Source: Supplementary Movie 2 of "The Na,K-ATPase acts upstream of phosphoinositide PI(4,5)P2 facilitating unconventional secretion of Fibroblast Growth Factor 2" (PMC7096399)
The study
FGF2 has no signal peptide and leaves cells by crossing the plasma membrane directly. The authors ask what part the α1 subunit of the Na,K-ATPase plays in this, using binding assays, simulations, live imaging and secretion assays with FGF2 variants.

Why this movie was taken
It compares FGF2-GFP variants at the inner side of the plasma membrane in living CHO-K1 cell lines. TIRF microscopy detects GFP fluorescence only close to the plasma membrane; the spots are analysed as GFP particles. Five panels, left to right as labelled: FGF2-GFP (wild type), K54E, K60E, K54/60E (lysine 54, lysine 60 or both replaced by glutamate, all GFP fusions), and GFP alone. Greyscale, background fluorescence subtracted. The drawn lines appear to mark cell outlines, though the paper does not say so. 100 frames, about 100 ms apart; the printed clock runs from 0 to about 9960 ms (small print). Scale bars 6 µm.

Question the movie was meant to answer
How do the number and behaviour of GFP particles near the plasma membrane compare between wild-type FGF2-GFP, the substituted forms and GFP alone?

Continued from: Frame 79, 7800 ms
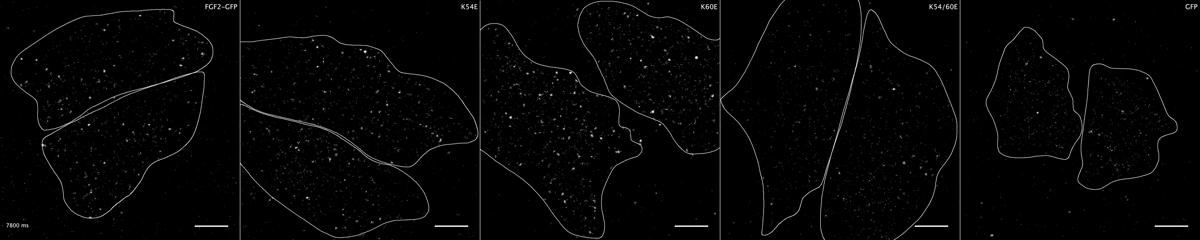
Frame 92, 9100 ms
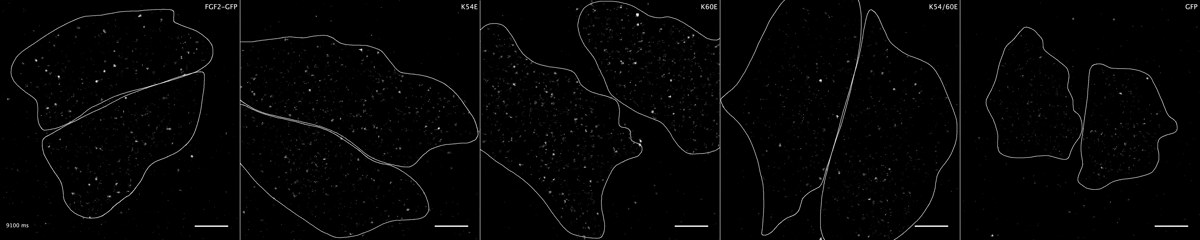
K60E FGF2-GFP loses one of its most durable membrane contacts. The particle at the cell margin, in place since the first frame, is still at full brightness at 8000 ms but gone at 8100 ms and has not returned by 9100 ms. Loss in a single frame, with no fading before it, fits release of a whole cluster, movement away from the glass or a dark state better than GFPs in a large cluster bleaching one by one. The deeper long-held particle, already flickering, disappears in the same frame; two such losses may coincide by chance.

In the neighbouring cell, a site at the edge facing the protrusion is bright at 7800 ms, dark at 7900 ms, bright at 8000–8100 ms, faint by 8300 ms and bright again at 8500–8700 and 9100 ms. If this is the contact I saw fading at 5700 ms, that loss was not final. Two other particles there keep their places from 8700 to 9100 ms.

Wild-type FGF2-GFP keeps one contact at the lower cell's tip among few others, with more there at 9000–9100 ms. The double mutant gains a bright particle at 8900 ms that holds in place, so it can still form strong contacts, though GFP alone remains mostly faint.

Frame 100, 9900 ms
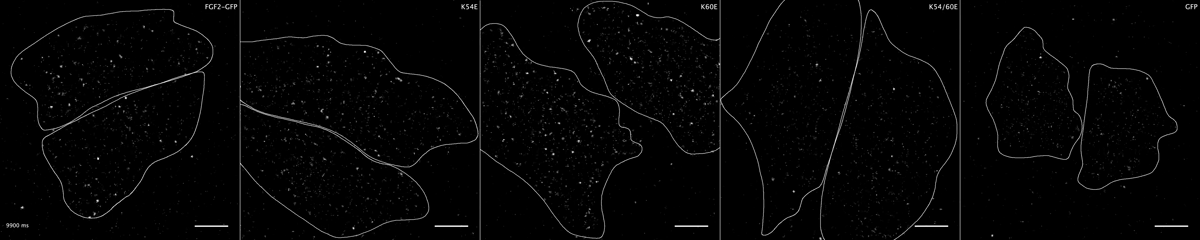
K60E FGF2-GFP is still exchanging at the membrane as the movie ends, with no shift in overall behaviour. One particle in the lower part of the close-up cell is bright at the same place at 9100 ms and again from 9400 to 9900 ms, weakening only briefly between. The contact at the protrusion's tip, bright since 8700 ms, is joined at 9400 ms by signal along the adjacent edge, is bright at 9700 ms and gone by 9900 ms, through unbinding, bleaching or local membrane lifting.

The double mutant's strong contact holds its place for about a second and dims only at the end. GFP alone shows a bright particle at 9200–9300 ms and again, in the same place, at 9900 ms.

Across the movie, moderately bright particles average about 4.9 per 100 µm² in wild type, 4.7 in K54E and 8.3 in K60E, but 1.6 in the double mutant and 1.5 in GFP alone. This fits weaker recruitment only when both lysines are replaced. Bright double-mutant particles, once present, stay as long as wild-type ones, so number more than lifetime separates them. Expression level and two cells per line still limit the ranking, and secretion itself remains unseen.

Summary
FGF2 bypasses the ER and Golgi and crosses the plasma membrane directly. In other work, it contacts Na,K-ATPase α1 first, through a surface that includes lysines 54 and 60 (PMC10945597), then binds PI(4,5)P2, oligomerises and is extracted by heparan sulfate. This movie samples only the particles near the membrane; no secretion is visible. All five lines show GFP particles from 0 ms, followed by continuous exchange without a triggered change. Many particles are seen for a single frame, while a minority stay fixed for seconds. In K60E, a contact at the cell margin was held in every frame from 0 to 8000 ms, wandering about 30 nm, and was gone at 8100 ms; other sites went dark and were occupied again. The wild-type lower cell's tip carried about twice the particle density of the rest of that cell, with one site occupied for almost seven seconds. K54E kept contacts near its upper margin. The double mutant made few contacts, some lasting nearly five seconds. Bright particles declined in every line, probably partly through bleaching.

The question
The movie answers fairly well for number. Moderately bright particles average about 4.9 per 100 µm² in wild type, 4.7 in K54E and 8.3 in K60E, against 1.6 in the double mutant and 1.5 in GFP alone. Sites held for about 3 s follow a similar order: 4.7, 3.7, 8.5, 1.6 and 1.2. Neither single substitution therefore shows a clear deficit, though K54E has somewhat fewer of the very brightest particles; replacing both lysines lowers recruitment to about a third of wild type. GFP alone is densely speckled with faint spots at 0 ms, so the deficit depends on counting brighter particles. Behaviour separates the FGF2 forms less: a bright double-mutant particle is as likely as a wild-type one to be there 100 ms or 1 s later, whereas GFP alone is retained less often. Two cells per line and unknown expression prevent a firm ranking, and the movie cannot identify Na,K-ATPase as the partner.

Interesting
First, the double mutant loses particles in number, not in persistence. This would fit lysines 54 and 60 helping FGF2 arrive while something else sets how long it stays; confidence is moderate, because bleaching and blinking cap the lifetimes seen. A blink-resistant tag at matched expression would test it.

Second, fixed contacts may not need PI(4,5)P2. In the study's companion recording, FGF2 carrying K127Q/R128Q/K133Q, a form that does not bind PI(4,5)P2 (PMC5601999), keeps about as many long-held sites as wild type, and adding K54/60E removes most of them. Direct capture by α1 is an attractive guess; imaging labelled α1 in the same TIRF field would test it.

Third, vacated sites are refilled more often than chance. Within a second, 30–55% of lost bright particles in wild type, K54E and K60E are followed by another at the same spot, against 12–20% at random positions in the same cells. Lasting docking sites are possible, but blinking would look the same, and a spot outside the K60E outline also returns repeatedly; confidence is low.

